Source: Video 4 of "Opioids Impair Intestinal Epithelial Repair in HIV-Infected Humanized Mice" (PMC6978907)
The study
The authors examine how opioids and HIV affect the gut lining, using humanized mice, patient tissue and small-intestinal organoids. The organoids are grown in Matrigel from crypts of wild-type mice or Tg26 mice, which carry an HIV-1 transgene lacking gag and pol, with saline or morphine (1 µM in the culture methods).

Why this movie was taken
It is one of four live-imaging movies of the organoid cultures, recorded in an IncuCyte. There are four conditions (wild-type or Tg26, saline or morphine), but the file has no descriptive caption and the frames carry no condition label. From file order it may be Tg26 with morphine; this is unsure. Single panel, greyscale transmitted light; no fluorescent marker is described for the live imaging. The printed clock runs from day 0, 0:00 to day 5, 0:00, in 32 frames (roughly 4 h apart, inferred). Field 1.00 x 1.00 mm; scale bar 200 µm.

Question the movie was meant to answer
How do the size and shape of individual organoids in this culture change, if at all, over five days?

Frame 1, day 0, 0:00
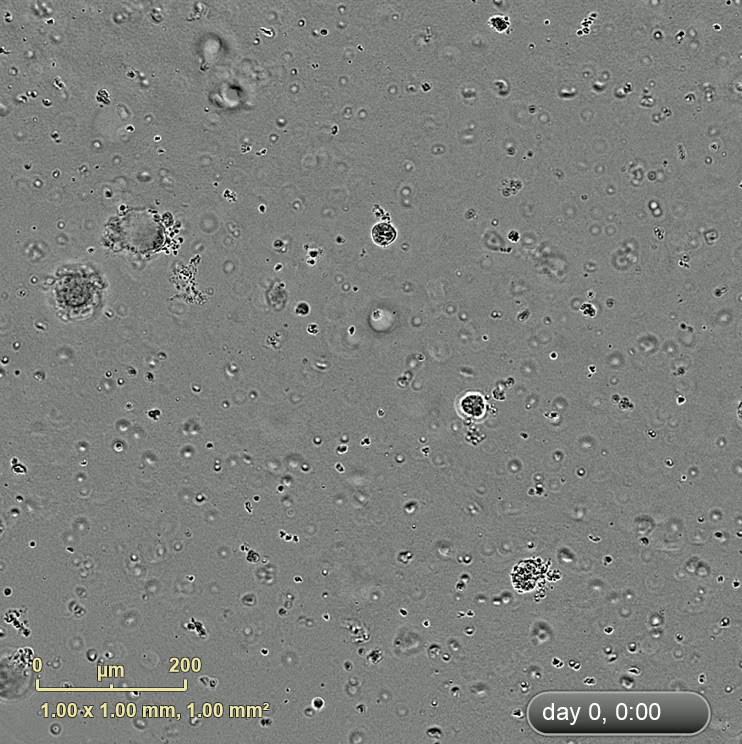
The culture is small-intestinal epithelium rebuilding itself from crypts embedded in Matrigel. In such cultures generally, Lgr5+ stem cells divide beside Paneth cells, which supply Wnt and Notch signals, while the gel replaces the basement membrane and the medium usually supplies EGF, Noggin and R-spondin. A fragment first seals into a hollow cyst with its apical side inward; it then buds new crypts where Paneth cells settle, and shed dying cells fill the lumen. The experiment asks whether HIV-1 proteins from the Tg26 transgene, morphine, or both disturb that renewal; this well's condition is unconfirmed, and one movie cannot separate them.

At clock zero the epithelium is sparse and unbudded. Two rounded bodies about 70–90 µm across, fringed with loose granular cells, are probably young organoids or crypt fragments that have closed up while shedding damaged cells. Two compact, smooth-edged spheres of about 35 µm are probably small cell clusters, though their viability cannot be read without a label. A granular, ragged cluster of about 50 µm looks more like disintegrating cells. The many scattered particles are probably single cells and fragments left by crypt isolation, most likely dying because they lost their neighbours and matrix contact. Growth would appear as lumen expansion, then budding.

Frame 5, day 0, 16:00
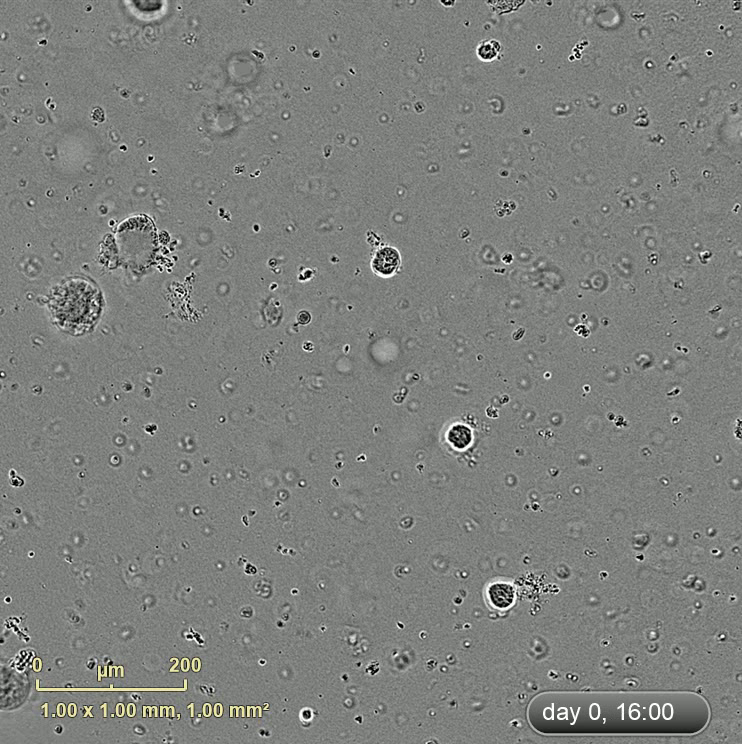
The surviving epithelium is mostly rounding up and tightening rather than growing. The ragged cluster I took for disintegrating cells is better read as living tissue, because by 8–12 h a compact, smooth-edged sphere of about 40 µm has emerged beside the granular material. Its cells have probably rebuilt E-cadherin junctions and contracted their cortical actin, leaving dead cells outside. By 16 h this sphere sits farther from its debris than the general drift explains, so it may be moving, or the softened gel may be yielding locally.

One of the two larger bodies now has a smooth, curved rim with cells seemingly ranked along it, consistent with polarising epithelium around a lumen, though its fringe of debris persists. Its neighbour has become rounder and perhaps slightly larger, but some of that sharpening could be focus. The two small spheres hardly enlarge. No crypt buds have formed, so this looks like the sealing phase before possible expansion.

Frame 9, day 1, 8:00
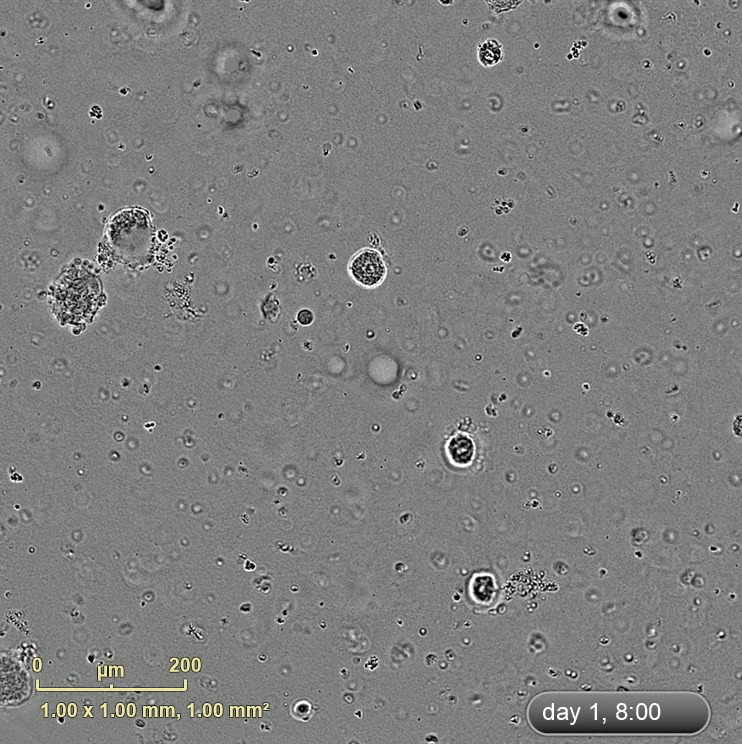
The epithelium has begun to grow, but unevenly. The small sphere nearest the two larger bodies widens from about 40 to 50 µm, most clearly from 20:00 on; if it is spherical, its volume has roughly doubled. Division, cell swelling or fluid secretion into a hidden lumen could each account for that. The other small spheres change little overall. Paler interiors in two of them could be early lumens or a focus effect.

Several spheres also travel about 20 µm in different directions, leaving their own debris behind while nearby particles stay put. That weakens bulk gel flow as an explanation and favours organoid motility, probably basal cells pulling on laminin through integrins, although very local gel softening remains possible.

One larger body now shows a more complete rim around a paler centre, consistent with a lumen. Its neighbour has drawn closer but lost its smooth outline as rounded cells protrude, suggesting shedding or weakened junctions. No crypt buds are visible.

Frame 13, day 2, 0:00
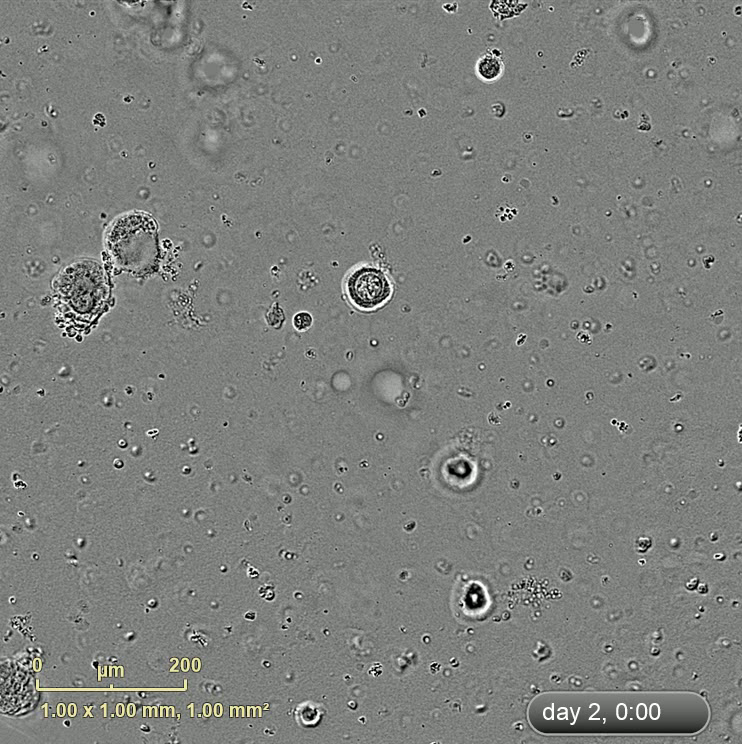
The epithelium is making its clearest step so far from solid sphere to cyst. The growing sphere widens again, from about 50 to 60 µm, and by day 2, 0:00 its cells form an even, darker wall around a paler, granular centre. This concentric organisation supports a lumen better than its earlier growth alone did. Apical secretion of ions and water is probably inflating the cavity while the wall adds cells; the granules inside may be shed cells.

The ragged larger organoid weakens my suggestion of failing junctions: it regains a curved margin over much of its surface, while rounded cells gather mainly at one end. It is probably extruding damaged cells from an epithelium that remains cohesive. Its neighbour, now almost touching it, keeps its rim and pale centre and widens from about 65 to 73 µm.

A much smaller body is growing too. The tiny sphere between the main cyst and the two larger organoids, only about 16 µm across on day 0, has reached about 24 µm, so a founder of one or a few cells seems able to survive and divide. The two small spheres beside debris show no clear growth; their brighter halos and darker cores probably reflect focus. The sphere-to-sphere difference may reflect how many stem and Paneth cells each retained. No buds are visible.

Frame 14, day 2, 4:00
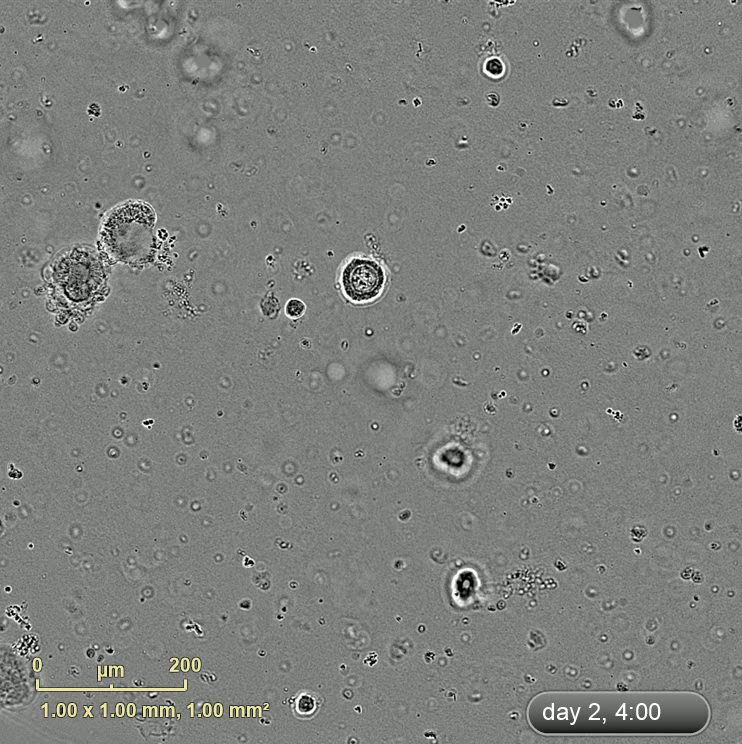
The growing cyst is holding its structure rather than expanding. It stays near 60 µm, with the darker wall around a paler, granular centre retained after the whole field has drifted. That persistence makes a lumen more likely and a passing focus effect less so. Growth may simply be too slow to register in 4 h, with fluid secretion and division adding little net volume.

The clearest change is in a small sphere at the field's upper edge. Relative to neighbouring particles it moves roughly 15–20 µm and separates from the debris it was touching. This again suggests basal cells pulling on matrix, though locally yielding gel could also do it. It looks smaller and darker, from compaction or a focus shift.

The ragged larger organoid now carries loose, rounded cells around more of its margin, so its shedding is less confined to one end than I described. Its neighbour keeps its rim and pale centre. No buds are visible.

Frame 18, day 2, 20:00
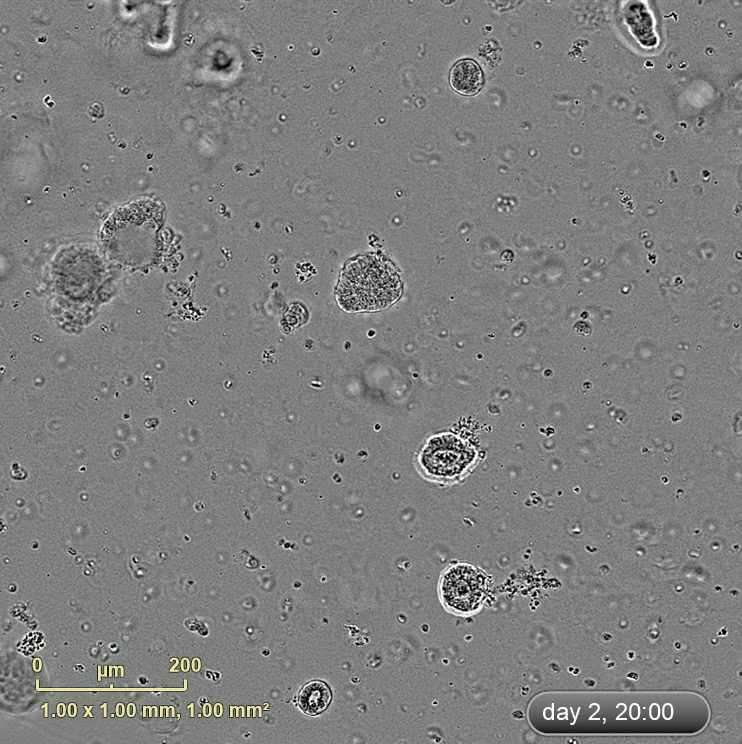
The cultured epithelium is enlarging in several organoids, and the smallest founder is growing while it sheds material. The main cyst reaches about 80–90 µm across. It was already widening by 12:00, so the growth is real, although a focus change by 16:00 exaggerates the final step. Division probably adds wall while fluid stretches it. Its angular outline could mean uneven wall tension, but no bud protrudes. The hidden lumen may only mean we now see the wall's surface rather than its mid-plane.

An organoid below it now shows a slit-like centre inside a thick wall, consistent with a lumen. The sphere near the upper edge, now about 45 µm, has moved steadily away from its debris, supporting motility; its earlier shrinkage was probably focus, not compaction.

The tiny sphere beside the main cyst, about 27 µm at 8:00, gains a separate fragment by 12:00, before the focus change, then turns ragged. By 20:00 it nevertheless spans nearly 40 µm, partly through focus, so extrusion of damaged cells from living epithelium fits better than wholesale death. Of the two original larger bodies, the upper widens from about 78 to 85 µm by 12:00, its cap of cells thickening beside the pale centre; the other shows no clear growth.

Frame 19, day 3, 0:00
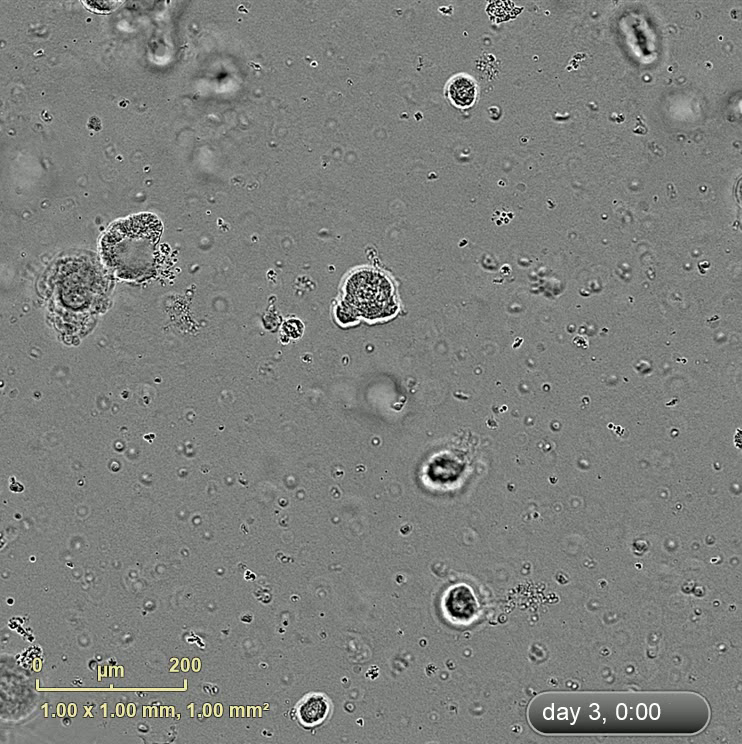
The main cyst has broken its round symmetry. The lower-left corner of its angular outline is now a distinct, darker lobe about 25–30 µm across, set off by a notch, while the organoid's overall span stays near 85–90 µm. This is the first clear bud candidate in focus, so the angular outline I put down to uneven tension may have been its precursor. In intestinal organoids generally, a Paneth cell niche locally raises Wnt signalling and apical constriction folds the wall outward; a fall in lumen volume at the onset helps that folding to happen [PMC11999871]. The lower wall also dents inward, so some fluid loss may be contributing here, but fluid loss alone could merely crumple the wall. A true bud should persist and elongate.

The tiny sphere beside it remains a rounded body of about 30 µm with small fragments stuck to one side. The granular, lens-shaped body next to it is not one of its fragments: it has lain in the same place since day 0 and the sphere has grown up against it. The upper of the two large touching organoids keeps a smooth rim, with a thick cellular cap over its pale centre; its neighbour is still fringed by shed cells. The apparent shrinkage of the lower organoids is mostly defocus.

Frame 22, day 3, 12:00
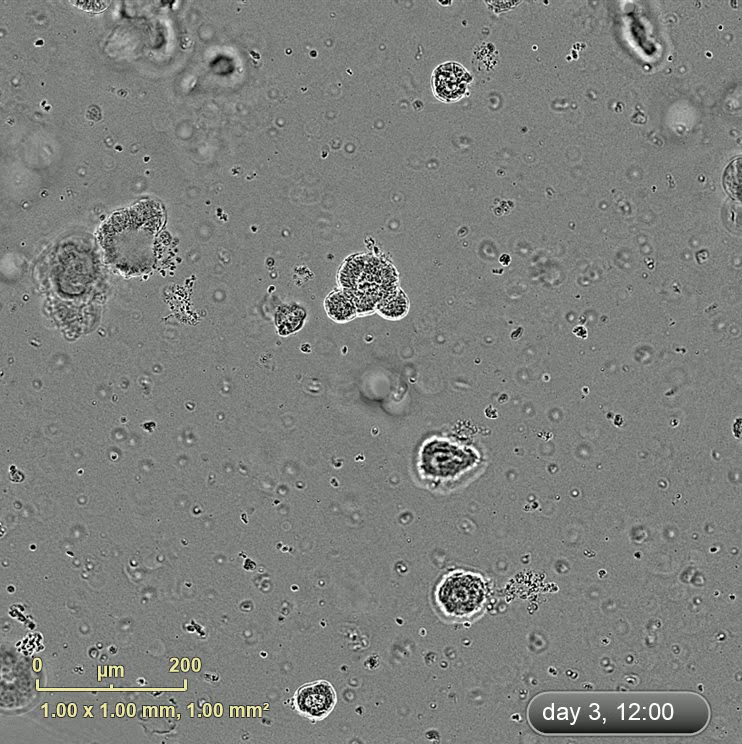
The main cyst is now budding, which settles the question I left open: the first lobe persists and lengthens through 4:00 and 8:00, and a second emerges on the opposite lower flank, distinct by 8:00. By 12:00 each is a rounded, necked dome about 40 µm across, on a body still near 80 µm, so overall span reaches roughly 115 µm. Outgrowth without central collapse makes fluid loss a poor sole explanation. Each bud is probably a new crypt, with Paneth and dividing stem cells at its tip and a contractile neck, though no label confirms those cells.

The upper touching organoid is starting as well: at 8:00 the end of its thick cap stands out as a knob about 30 µm across with a notch beneath it. At 12:00, with a different focus, the knob reads only as a rounded shoulder, so this is an early bud whose outline depends on the plane.

Other organoids in focus lag behind. The slit-lumen organoid keeps a pointed end through every frame, now about 80 µm long, perhaps an early bud. The round one below it shows concentric layering near 70 µm, with some of its apparent gain due to focus. The tiny sphere beside the main organoid now spans about 40 µm, with granular contents, so it is still growing.

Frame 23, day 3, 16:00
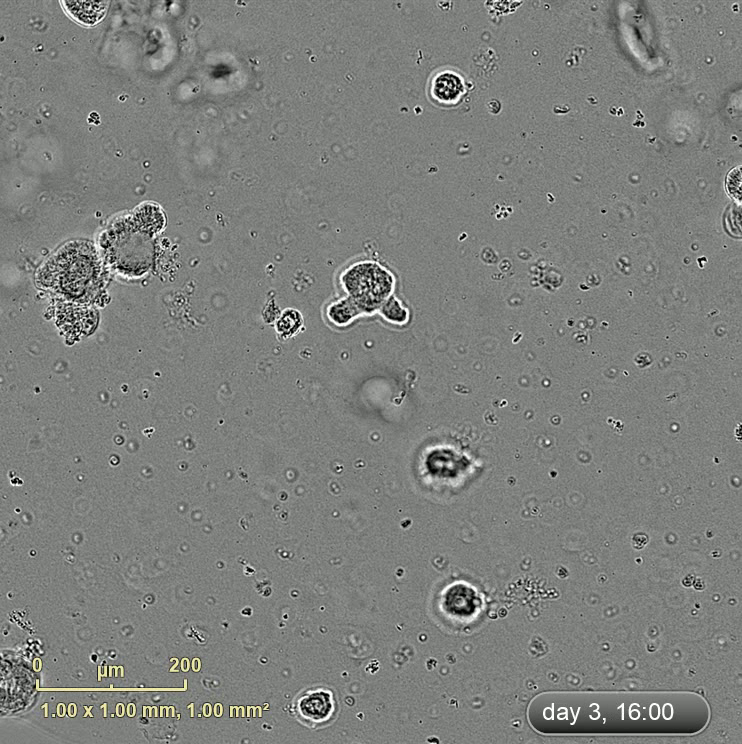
The main organoid is holding its two crypt-like buds and probably sharpening their necks. Its span stays near 110 µm, but the domes now read as blunt fingers angled away from the body, with deeper clefts at their shoulders. Contractile cells at the neck could produce this while division extends the tip, although the thinner look is partly focus, so I would not claim net growth over these 4 h.

The upper touching organoid's bud is now plain: the knob first seen at 8:00 has become a rounded lobe about 40 µm across, set off by a notch beside the pale lumen. Its persistence through changes of focus makes a forming crypt more likely, and the thick cap I described earlier was probably the tissue it grew from. Its neighbour shows a cohesive body with a ragged lower lobe, either a bud or accumulated shed cells.

The small body beside the main organoid keeps a compact rim around a paler centre, supporting surviving epithelium. The lower organoids' apparent shrinkage is defocus.

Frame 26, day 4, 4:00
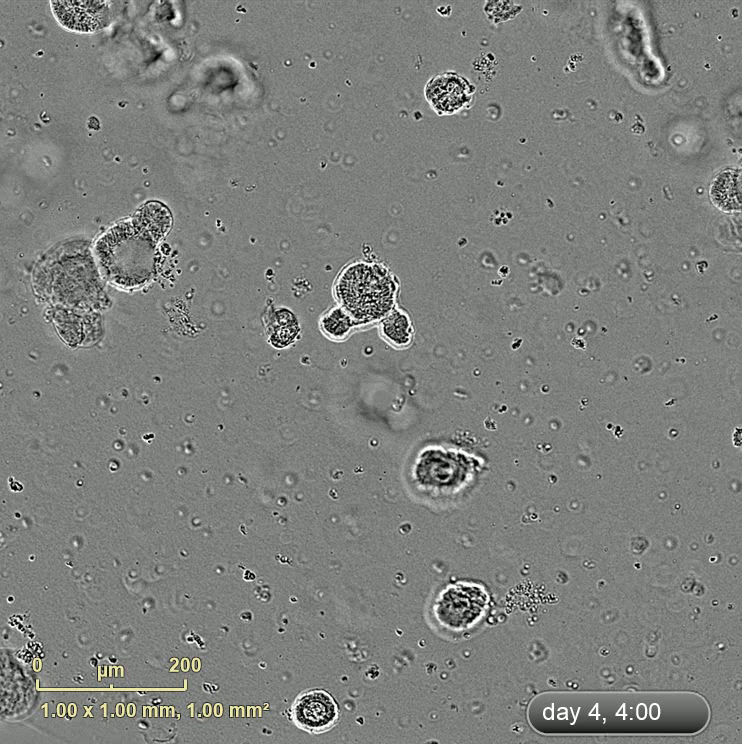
The main organoid is lengthening one of its crypt-like buds more than it is enlarging its body. The bud farther from the small neighbour was a round dome of about 37 µm at day 3, 12:00 and is now a finger about 50 µm long and 36 µm wide, while the other bud stays near 36 µm. The body, seen in similar focus, has only gone from about 76 to 79 µm; its larger apparent swelling since 16:00 is mostly recovery from defocus. Overall span is roughly 125 µm. Division in the crypt probably supplies the new length, with the necks staying tight. In other intestinal organoids, crypts that have already budded keep their shape even when the lumen is inflated [PMC11999871].

The upper touching organoid's lobe persists and extends with a smooth wall, making a bud more convincing. Its body also enlarges around the pale lumen, and fine striations across the wall suggest columnar cells.

Budding is broader than the in-focus organoids suggest: a long organoid cut by the field's upper edge, outside the focal plane, now ends in a lobe behind a narrowed neck, and another blurred one has put out a side lobe. The sphere near the upper edge widens from about 45 to 65 µm and the lowest reaches about 60 µm with concentric layers, though refocusing exaggerates both. The main organoid's small neighbour also enlarges, with two compartments inside.

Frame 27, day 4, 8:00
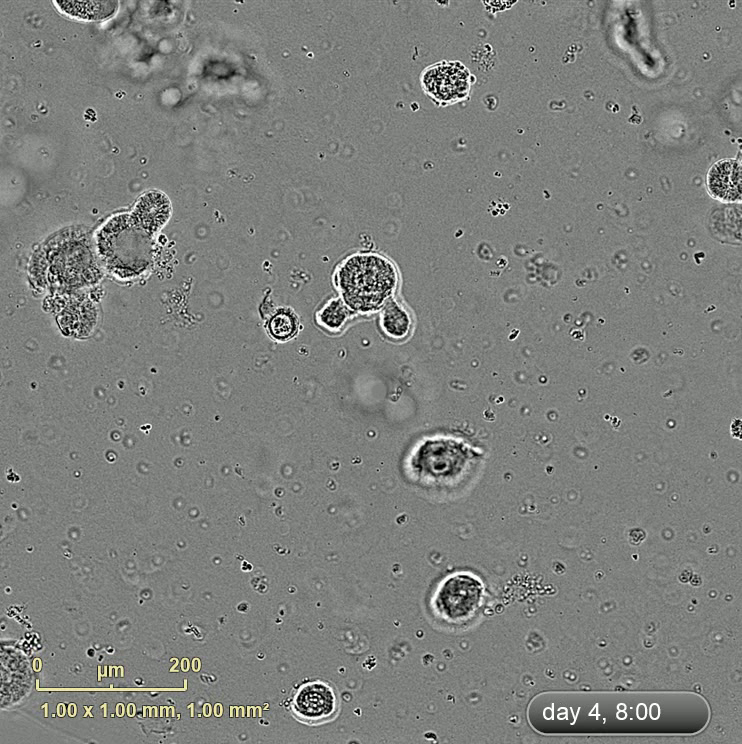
The small neighbour of the main organoid now reads as an intact cyst. Its irregular, two-compartment body has become a round sphere about 43 µm across, with a dark, even wall around a paler centre. It has not grown, so its cells have probably tightened their junctions and evened out wall tension around a lumen. Refocusing enhances the ring. The thin tail beside it does not belong to it: that is the exposed end of the lens-shaped body that has lain there since day 0.

The upper touching organoid's bud is becoming more finger-like, and a pale streak along its centre may be a crypt lumen, perhaps continuous with the main cavity. Its body does not enlarge, so new cells or local wall reshaping could account for the bud better than general inflation.

The main organoid rounds its body slightly, near 80 µm, and keeps both necked buds; the longer one measures about 53 µm from neck to tip, so it may still be lengthening. The left touching organoid looks more ragged, consistent with continued shedding, although focus contributes.

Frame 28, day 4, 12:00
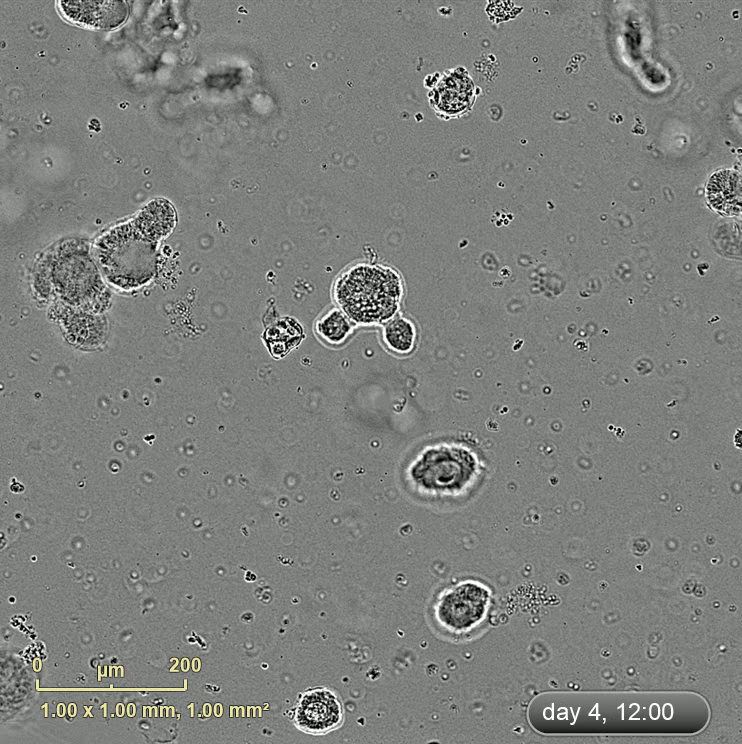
The small neighbour of the main organoid has lost its round cyst form, so my reading of an intact cyst with evened-out wall tension now looks premature. Within one interval it widens from about 43 to 55 µm and becomes angular, with pointed corners and several pale compartments between thin partitions. Its wall may have buckled or ruptured while cells pull on the matrix at the corners; swollen, vacuolated dying cells could look similar. Focus alone would not produce those corners.

The main organoid broadens slightly, its body going from about 80 to 82 µm and mainly in width, too little to call inflation over 4 h. The longer bud keeps its length of about 50 µm and fills out from about 32 to 37 µm wide, while the other rounds up near 40 µm, so the buds are growing at least as much as the body. The upper touching organoid keeps its bud and clearer wall striations, but its body is drawn into a blunter, pear-like shape, perhaps from tension along the wall.

The sphere near the upper edge now carries a knot of rounded cells, probably being shed; it does not grow.

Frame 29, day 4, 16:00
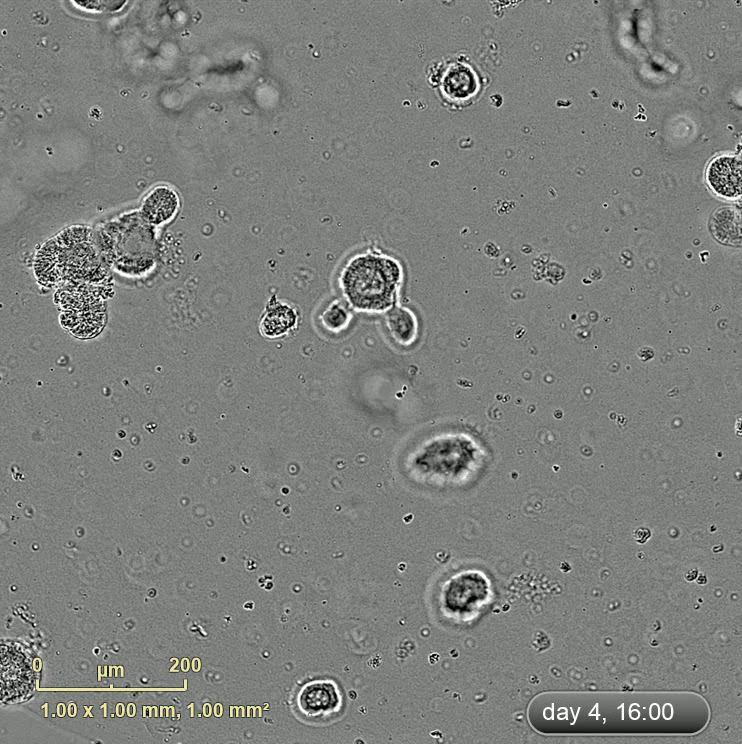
The upper touching organoid keeps its crypt-like bud while its shape reads differently in a shifted focal plane. The bud is a smooth, nearly round dome about 48 µm across behind what looks like a deeper cleft, and it has not widened. Contraction of cells at the neck would deepen the cleft, but the field's fixed particles blur in this frame too, so I would not claim a real tightening.

The small neighbour of the main organoid loses its corners and returns to a rounder, granular body near 50 µm. That weakens my suggestion of rupture; a temporarily buckled wall that recovered is more likely, although its viability remains uncertain. The spike beside it is the end of the older lens-shaped body, not part of its wall.

The left touching organoid shows a curved, cohesive edge on its lower lobe, favouring a bud over a heap of shed cells, though sharper focus reveals this. The main organoid keeps both buds; its apparent drop to about 80 µm, like the shrinkage of the upper sphere, is largely defocus, so neither further inflation nor collapse is established.

